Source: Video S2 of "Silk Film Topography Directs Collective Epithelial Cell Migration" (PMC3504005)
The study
The authors seed droplets of human corneal-limbal epithelial (HCLE) cells, an immortalized line, to form sheets on flat silk films, on silk films with parallel microscopic ridges (2 µm wide, 4 µm pitch, 1.5 µm deep) and on glass. They film the sheet borders and test how surface topography relates to collective and single-cell movement.

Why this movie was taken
It is a representative view of a sheet border on a patterned film, filmed from one day after seeding. The caption assigns it to movement perpendicular to the ridge edges; a companion movie is assigned to parallel movement. It is unsure that this label matches the file, so ridge direction should be judged from the fine lines in the frames. No drug or antibody is mentioned for this movie. Single-panel phase contrast, no fluorescent marker; one frame every 10 min for 10 h, clock at top left. Scale bar 200 µm.

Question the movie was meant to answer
How do the sheet border and its individual cells behave over 10 h on the ridged surface, relative to the ridge direction?

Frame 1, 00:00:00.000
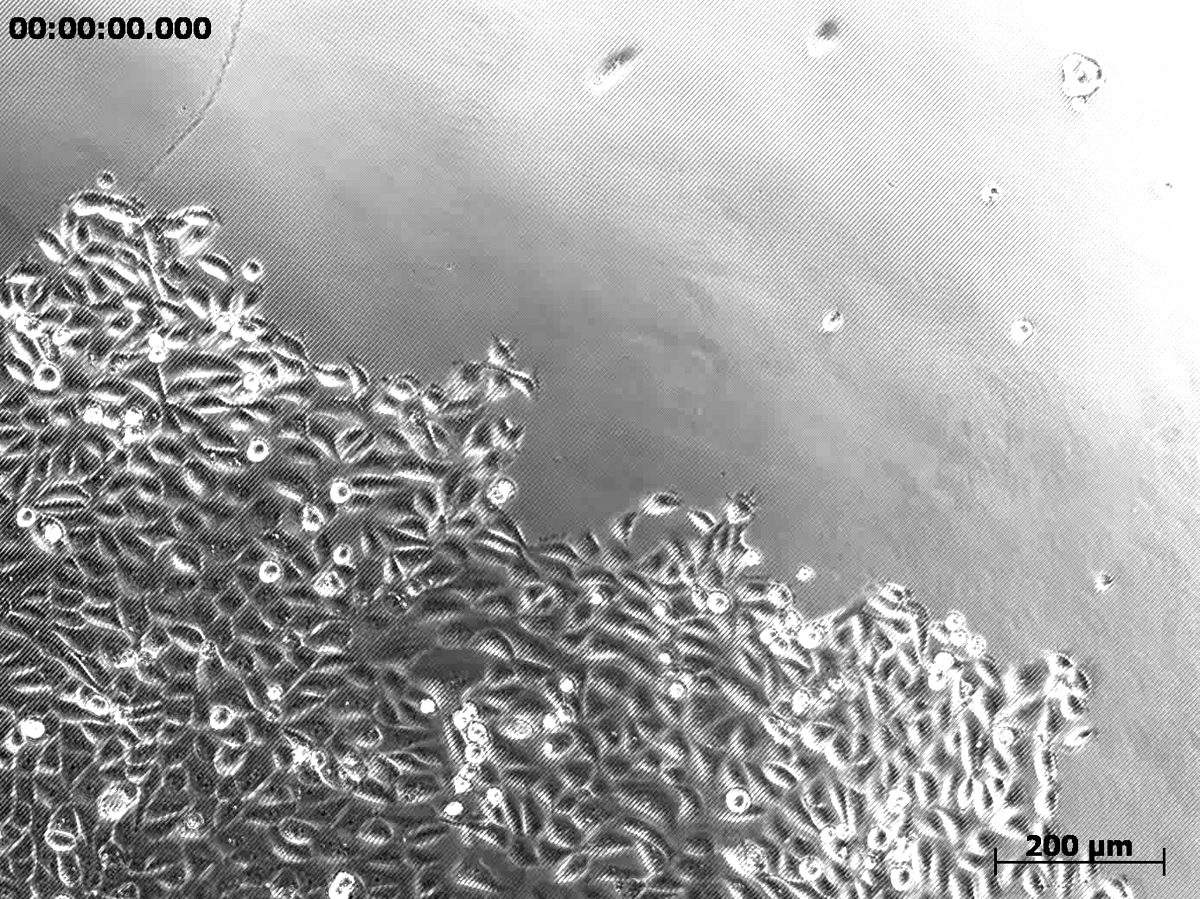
HCLE cells, an immortalized line from the human corneal surface, form a cohesive sheet here with a free edge facing bare, ridged silk. In epithelia generally, cadherin junctions hold neighbours together, while border cells extend actin-driven lamellipodia, grip the substrate through integrins and pull on the cells behind. Ridges 2 µm wide can bias these adhesions and actin bundles (contact guidance), so the movie tests whether topography steers the border as a whole, its individual cells, or both.

One day after seeding, the sheet is already well established. Its interior is a mosaic of closely packed polygonal to spindle-shaped cells, interrupted by a small cell-poor gap. The border is ragged, with clusters projecting beyond the recessed stretches between them, so the sheet is not a uniform front. Small, bright, rounded cells within and on the sheet could be dividing, loosely attached or dying; one frame cannot separate these. The film ahead is nearly empty apart from a few isolated bodies, probably single cells.

The ridges are well resolved: parallel lines about 4.3 µm apart, close to the stated 4 µm pitch and absent from the flat-film movie, run from the sheet out toward bare film, steeply across the overall border. Outward advance would therefore be mostly parallel to them, contrary to the caption. Few interior cells lie along the ridges; most long axes cross them, nearer the line of the border, although phase shading exaggerates this. Migration cannot yet be judged.

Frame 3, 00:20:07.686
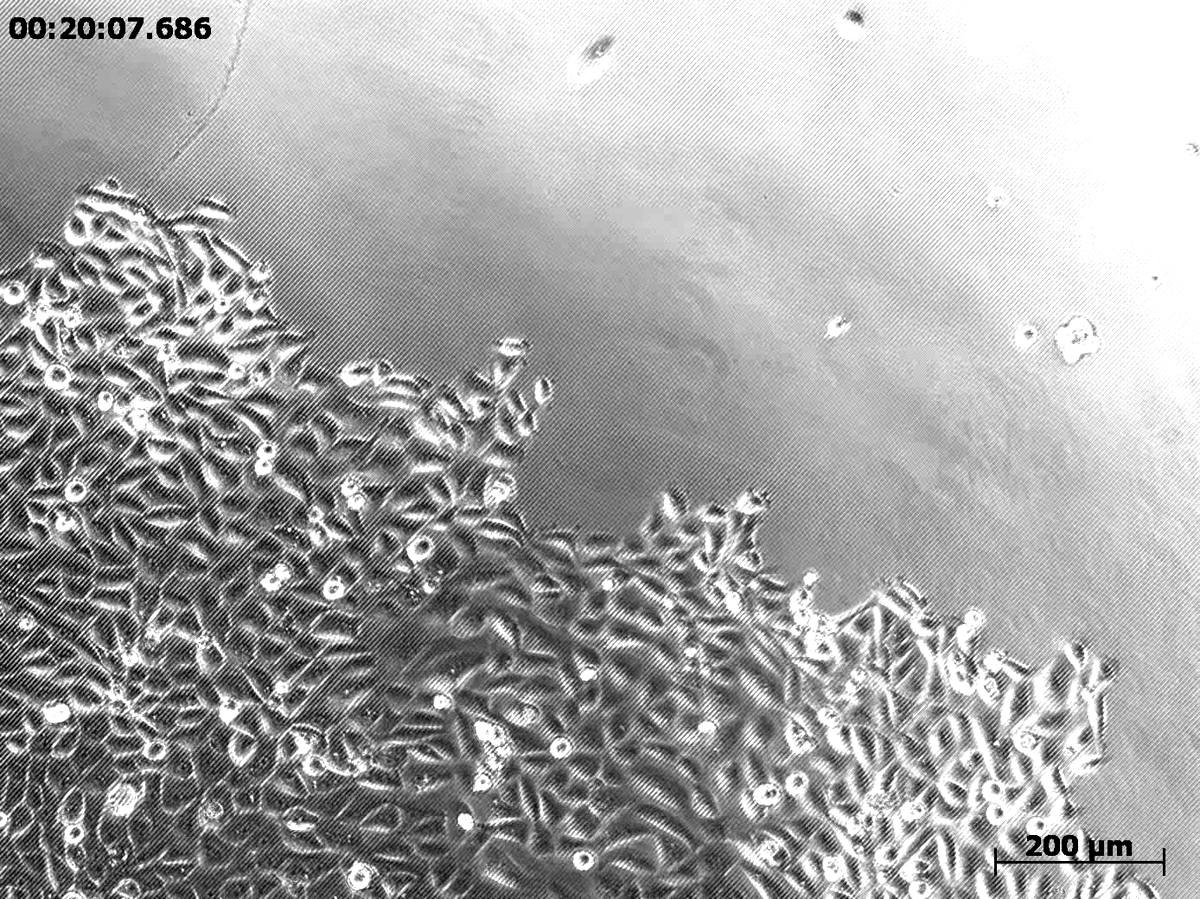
The sheet is proliferating while the whole of it starts to edge outward. In the interior, three rounded cells have each become a closely apposed pair, two within the first ten minutes and one in the second. This fits mitotic rounding followed by cytokinesis, so at least some of the round cells left undecided earlier were dividing. Another cell near the cell-poor gap has newly rounded up, perhaps entering mitosis, though detachment would look similar. Division adds cells behind the edge, but 20 minutes is too short for it to drive the advance.

At the border, cells in the projecting clusters change shape and reach over bare film, and most stretches gain about 10-15 µm; only the recess beside the middle cluster and the debris-lined stretch near the scale bar barely move. Interior cells far behind the edge shift outward by about 20 µm in the same time, so the layer is already moving together, by tip cells pulling, interior cells crawling, or both. The field itself drifts about 9 µm, but along the border, so it cannot explain this. Interior cells still show no common ridge alignment.

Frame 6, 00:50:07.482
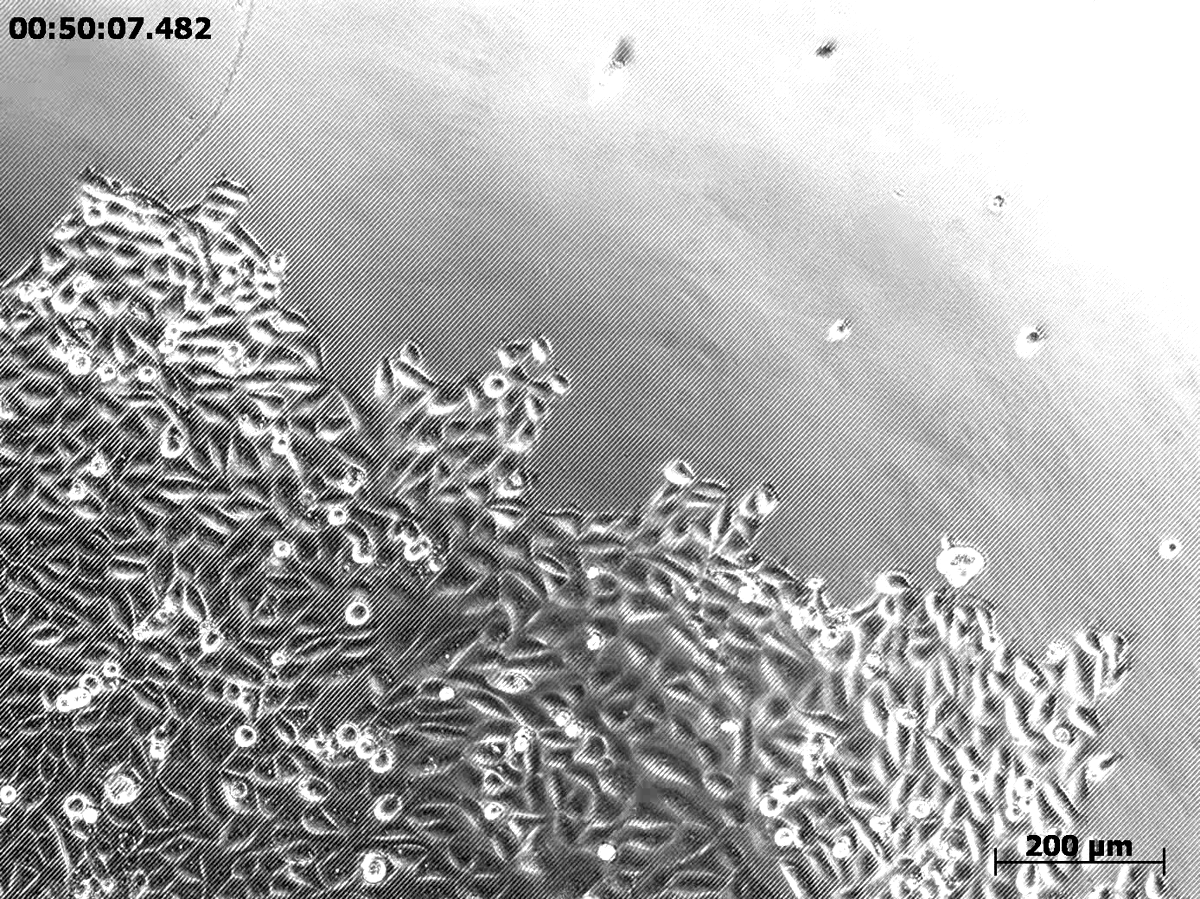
The border is now advancing by its own crawling, with the layer behind it moving too. The tips of several projecting groups have moved outward by about one cell length, roughly 20-35 µm, while a tiny speck on the film shifts only a few micrometres, so drift cannot explain it. Tip cells keep contact with followers, and the recess beside the middle cluster moves out almost as far, about 20 µm; only the debris-lined recess near the scale bar lags. Interior cells also shift about 25 µm, so the edge keeps its shape rather than becoming more ragged. Lamellipodial traction at tips, transmitted through cell junctions, could do this, but crawling of interior cells may contribute. The tips move roughly along the ridge direction, but that is also outward from the sheet, so guidance cannot be separated from free space. Interior cell axes still differ by region.

The cell that rounded near the cell-poor gap earlier now appears as a close pair, favouring mitosis over detachment. A spindle-shaped neighbour rounded within the last 10 minutes, probably also entering division. The clump that travelled hundreds of micrometres to the border is floating, not migrating.

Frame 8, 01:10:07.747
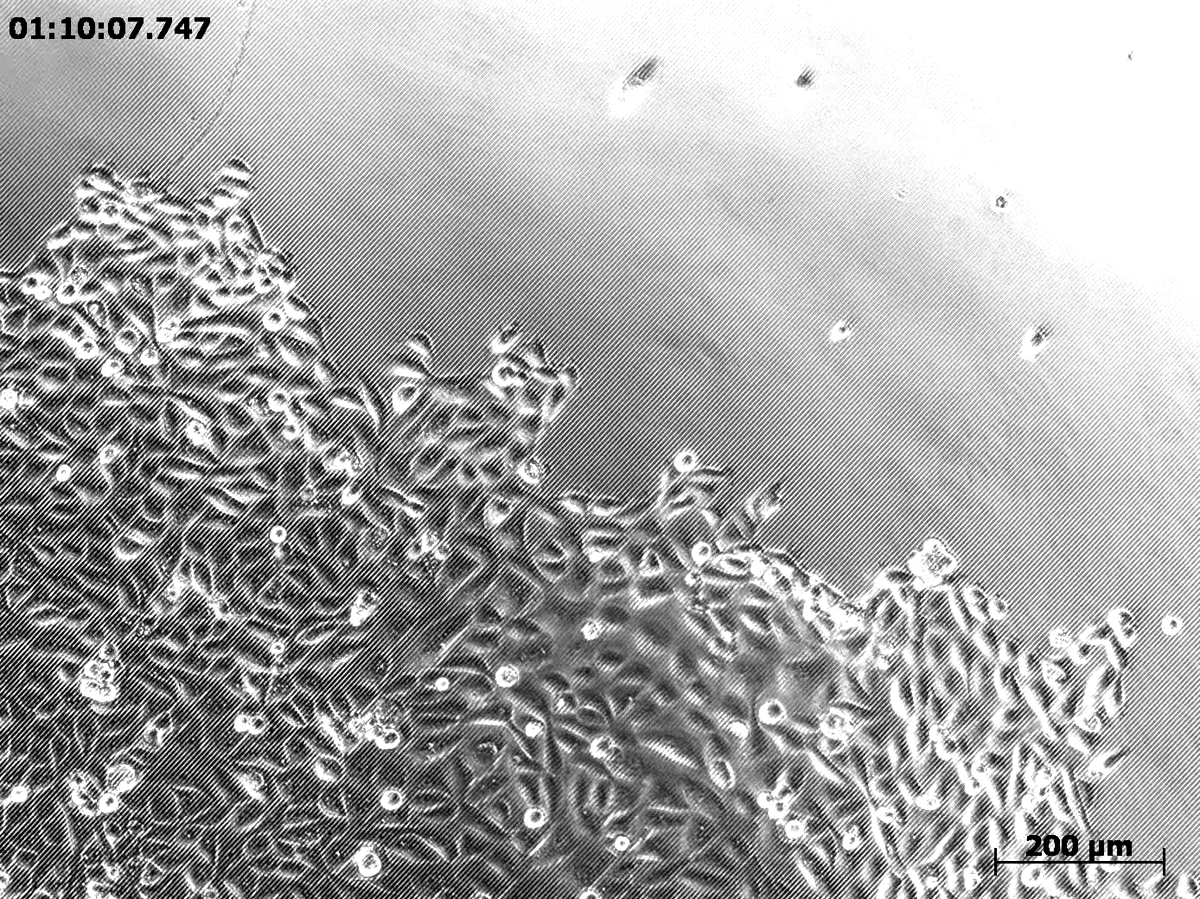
The sheet keeps advancing along most of its border. The tip of the uppermost cluster gains roughly 15-25 µm and that of the cluster nearest the scale bar rather more, while the shallow recess between the two middle clusters gains 20-25 µm and cells deep in the interior shift nearly 20 µm; a tiny speck on the film moves only a few micrometres. Probably recess cells extend their own lamellipodia, or neighbours are pulling them through junctions; phase contrast cannot tell which. Advance again runs outward, roughly along the ridges, so guidance remains unproven.

Division is not confined to the interior. The tip cell of the cluster right of that recess rounded within ten minutes and stays round, probably entering mitosis and pausing its crawling, while a spindle-shaped neighbour still reaches outward. A round interior cell below the cell-poor gap became a close pair in the last ten minutes, consistent with cytokinesis. Interior cells still show no common ridge alignment.

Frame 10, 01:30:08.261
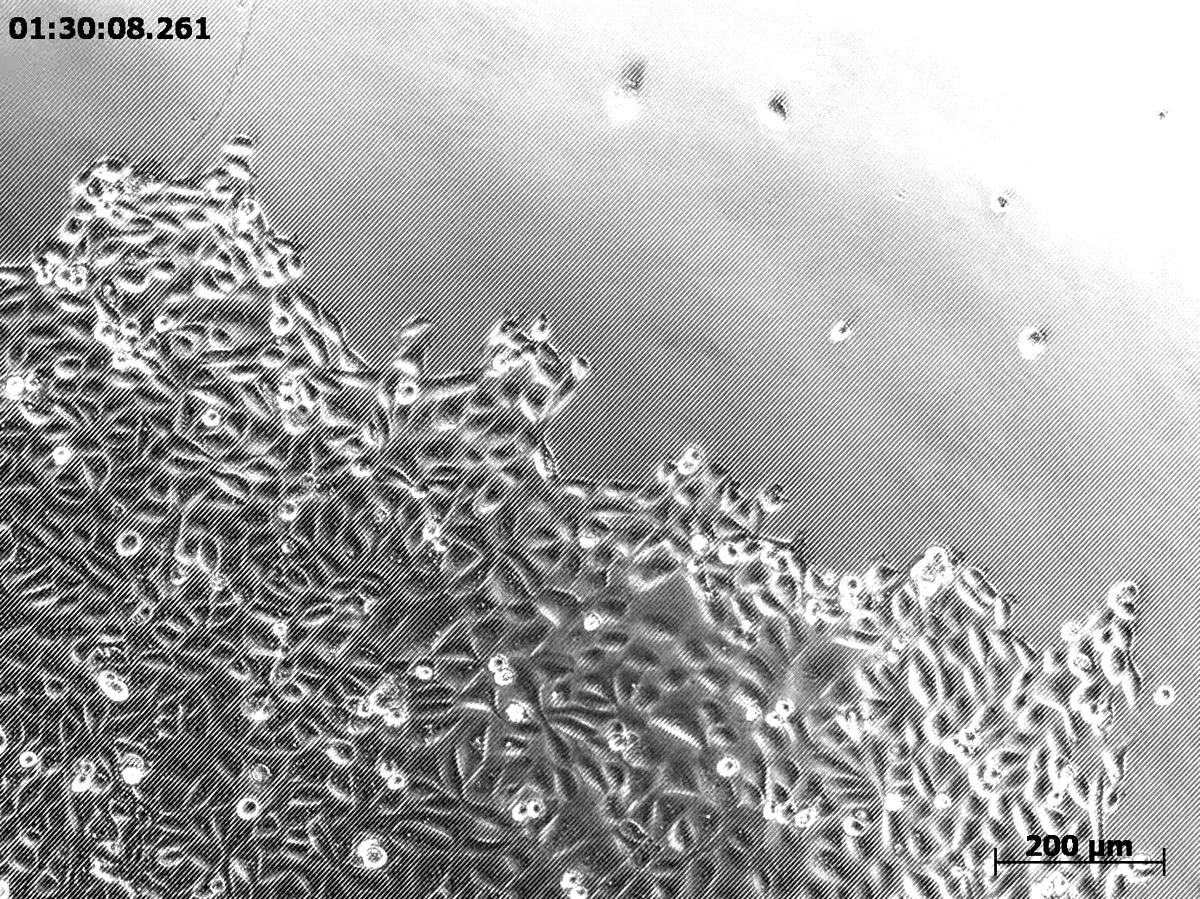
The sheet keeps advancing by crawling along its border, deep recesses included. Tip cells of the uppermost cluster and of the cluster above the scale bar gain about 30-45 µm in 20 minutes while a tiny speck on the film stays put. The deep recess between the uppermost and middle clusters moves out by about 25 µm, whereas the bright, debris-lined recess left of the scale bar gains only about 10 µm. The two leading tips move obliquely to the ridges, perhaps 20-40° off, which weakens the earlier reading of travel along them and argues against strict contact guidance. By contrast, an isolated cell out on the film travels back along the ridge axis, toward the sheet.

Division continues at the same time. The tip cell that rounded earlier now looks like a close pair, favouring mitosis, while cells beside it fill in the cluster. Three round interior cells also became pairs in the last ten minutes, fitting cytokinesis. Another, oval at first, rounded within ten minutes and remains round, probably in mitosis. Interior axes still show no common ridge alignment.

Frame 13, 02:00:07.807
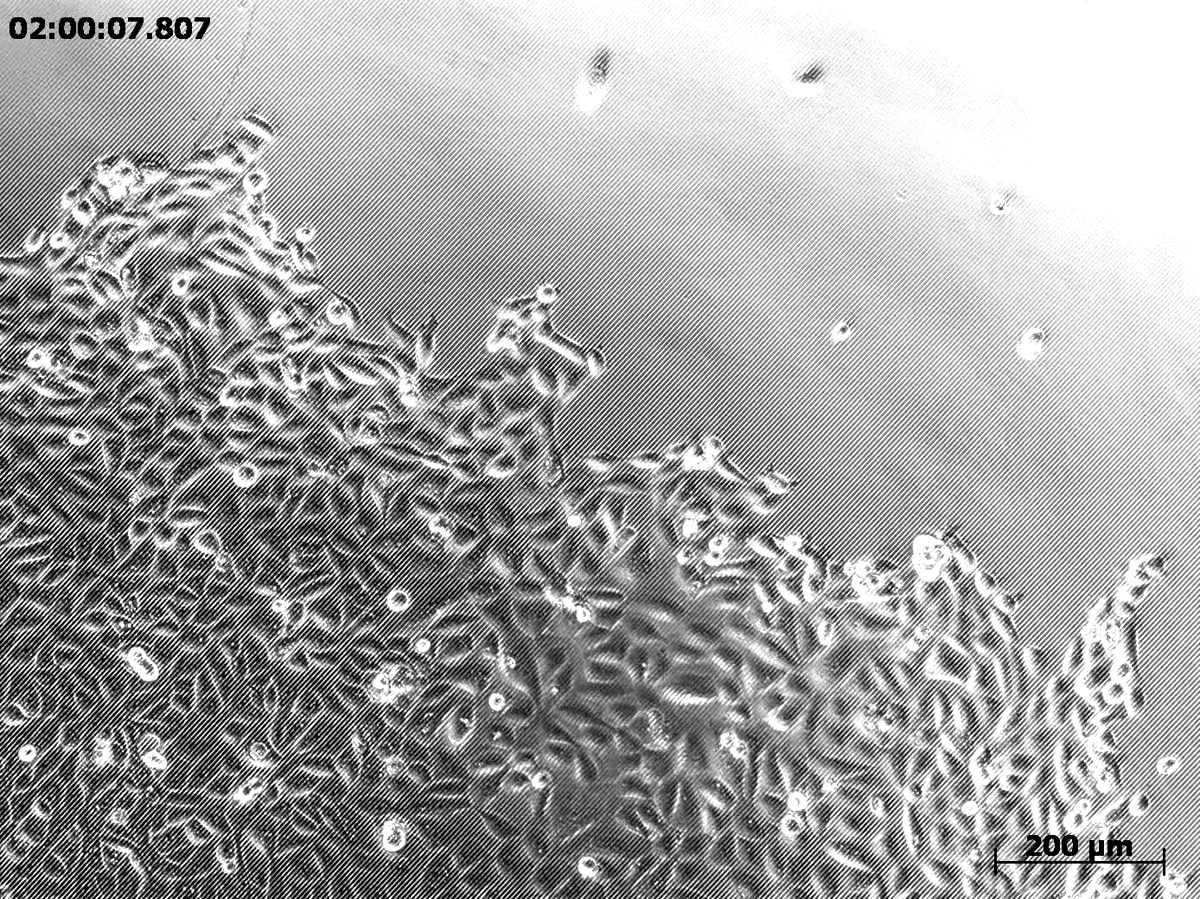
The sheet continues to move as a connected body, not only at its tips. Over 30 minutes the finger above the scale bar advances about 50 µm and the uppermost and middle clusters about 30-40 µm, while a tiny speck on the film stays put. Bright round cells and the layer around them, hundreds of micrometres behind the edge, shift roughly 25-30 µm outward as well. Junctions transmitting pull from crawling edge cells could explain this, but spreading and crawling of interior cells may contribute: in another epithelium, cells behind future leaders raise their traction before those leaders emerge (PMC6110746).

The finger above the scale bar narrows as it extends, and it and the uppermost tip now move close to the ridge direction, so my earlier argument against guidance looks too strong. Free space lies the same way, and one middle-cluster cell stretches across the lines. Cells also narrow the cell-poor gaps behind the border.

One round interior cell elongated, became a pair and probably began flattening again, consistent with completed mitosis. Two others rounded up and may be entering it.

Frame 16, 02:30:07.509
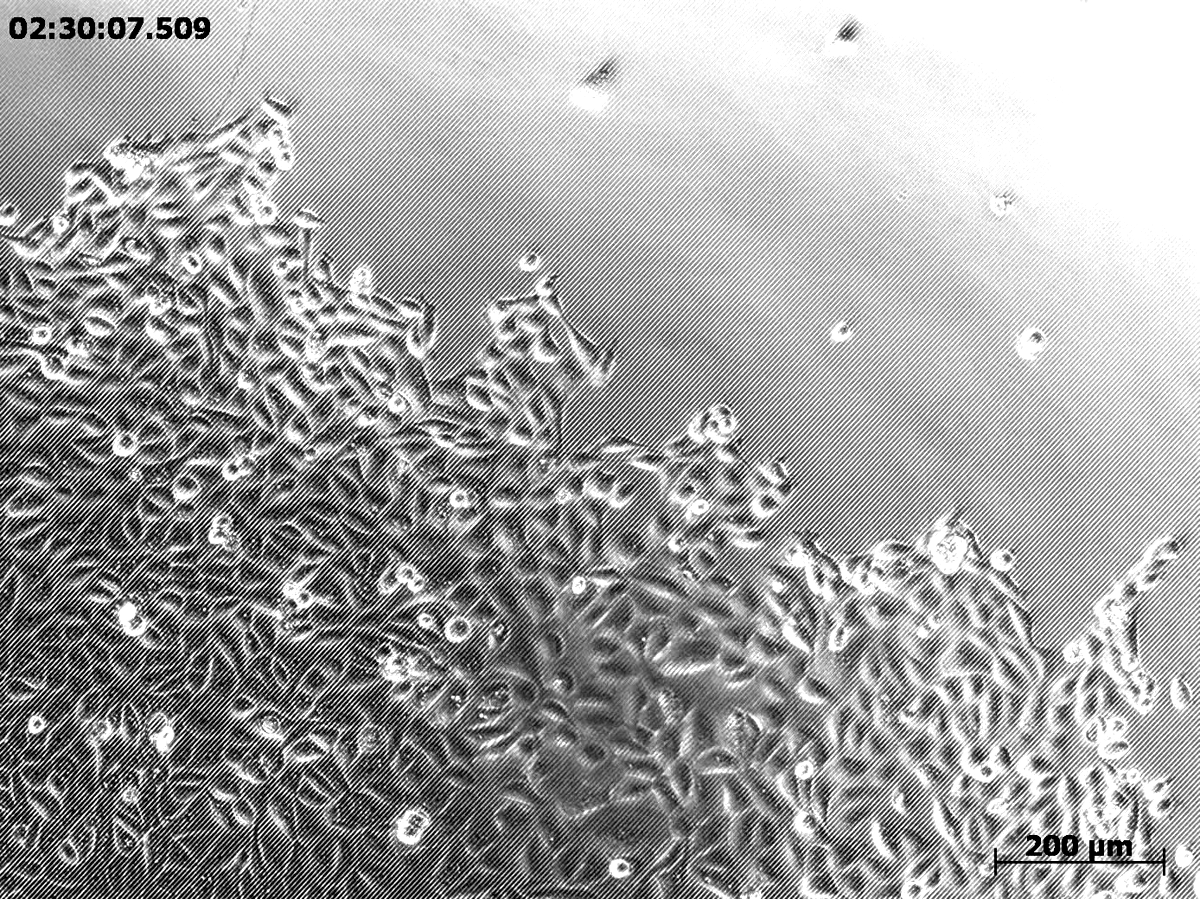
The sheet keeps creeping outward, but unevenly along its border. The uppermost tip and the finger above the scale bar each gain roughly 30 µm, close to the ridge direction; for the finger that is less than before. The recess between the uppermost and middle clusters fills by about 35 µm, while the debris-lined recess stalls. The middle cluster's two points also nearly stall, and the cell edge between them draws into a longer, thinner, concave strip across the ridges. This suggests tension between anchored ends, so local pulling can override any ridge guidance.

A round cell at that cluster's tip separates from it and ends about 30-40 µm beyond; loosened attachment is likelier than crawling. Another border cell, beside the bright clump, rounds up in the last ten minutes. An isolated cell out on the film, which had been moving back toward the sheet, travels about 70 µm outward along the ridge axis.

In the interior, three round cells become pairs, two of them by 02:20, and begin losing their round outlines, fitting cytokinesis and respreading. They also shift about 15-30 µm outward, so the sheet still moves together. Interior axes remain mixed.

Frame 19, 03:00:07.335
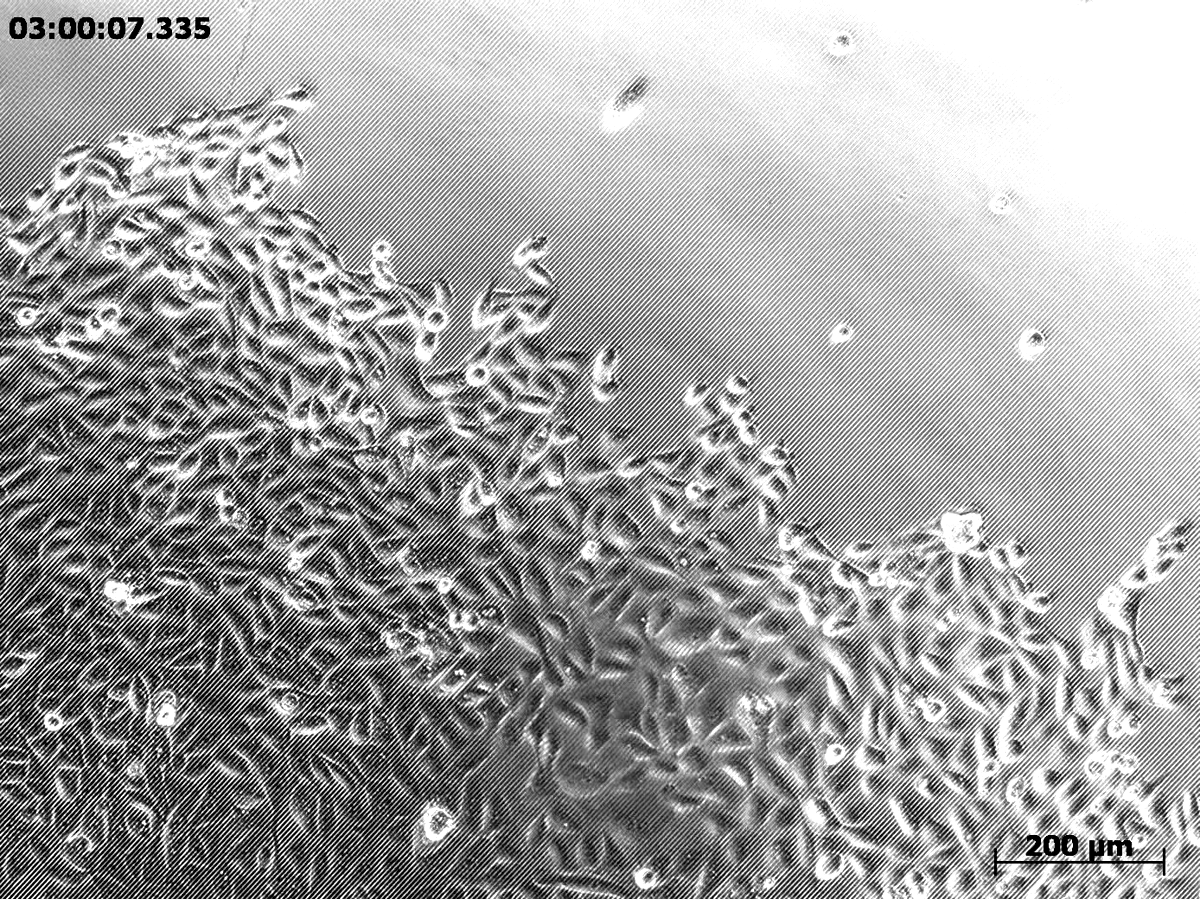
The strained border between the middle cluster's two points has given way, which supports the tension suggested earlier. The long strip thinned, and its cell nearest the scale bar lost its tail and shortened into a compact body, now almost isolated; probably a junction or rear adhesion released and actomyosin contracted it. The round cell beyond this cluster was not loosening, as I proposed: it holds its position, elongates and meets the advancing tip.

Elsewhere crawling continues. The next cluster, previously tipped by rounded cells, extends about 40-45 µm and splits into two points, and the uppermost tip gains about 30 µm near the ridge direction, while the finger above the scale bar slows to roughly 10-20 µm. Bright markers in the interior drift about 20-30 µm, upward in the left part but nearly sideways lower down, so the sheet probably follows its nearest free edge as well as any ridge cue.

Two border cells flanking the deep recess rounded by 02:50, probably entering mitosis. One long-rounded interior cell became a pair by 03:00, while earlier pairs flattened back into the sheet.

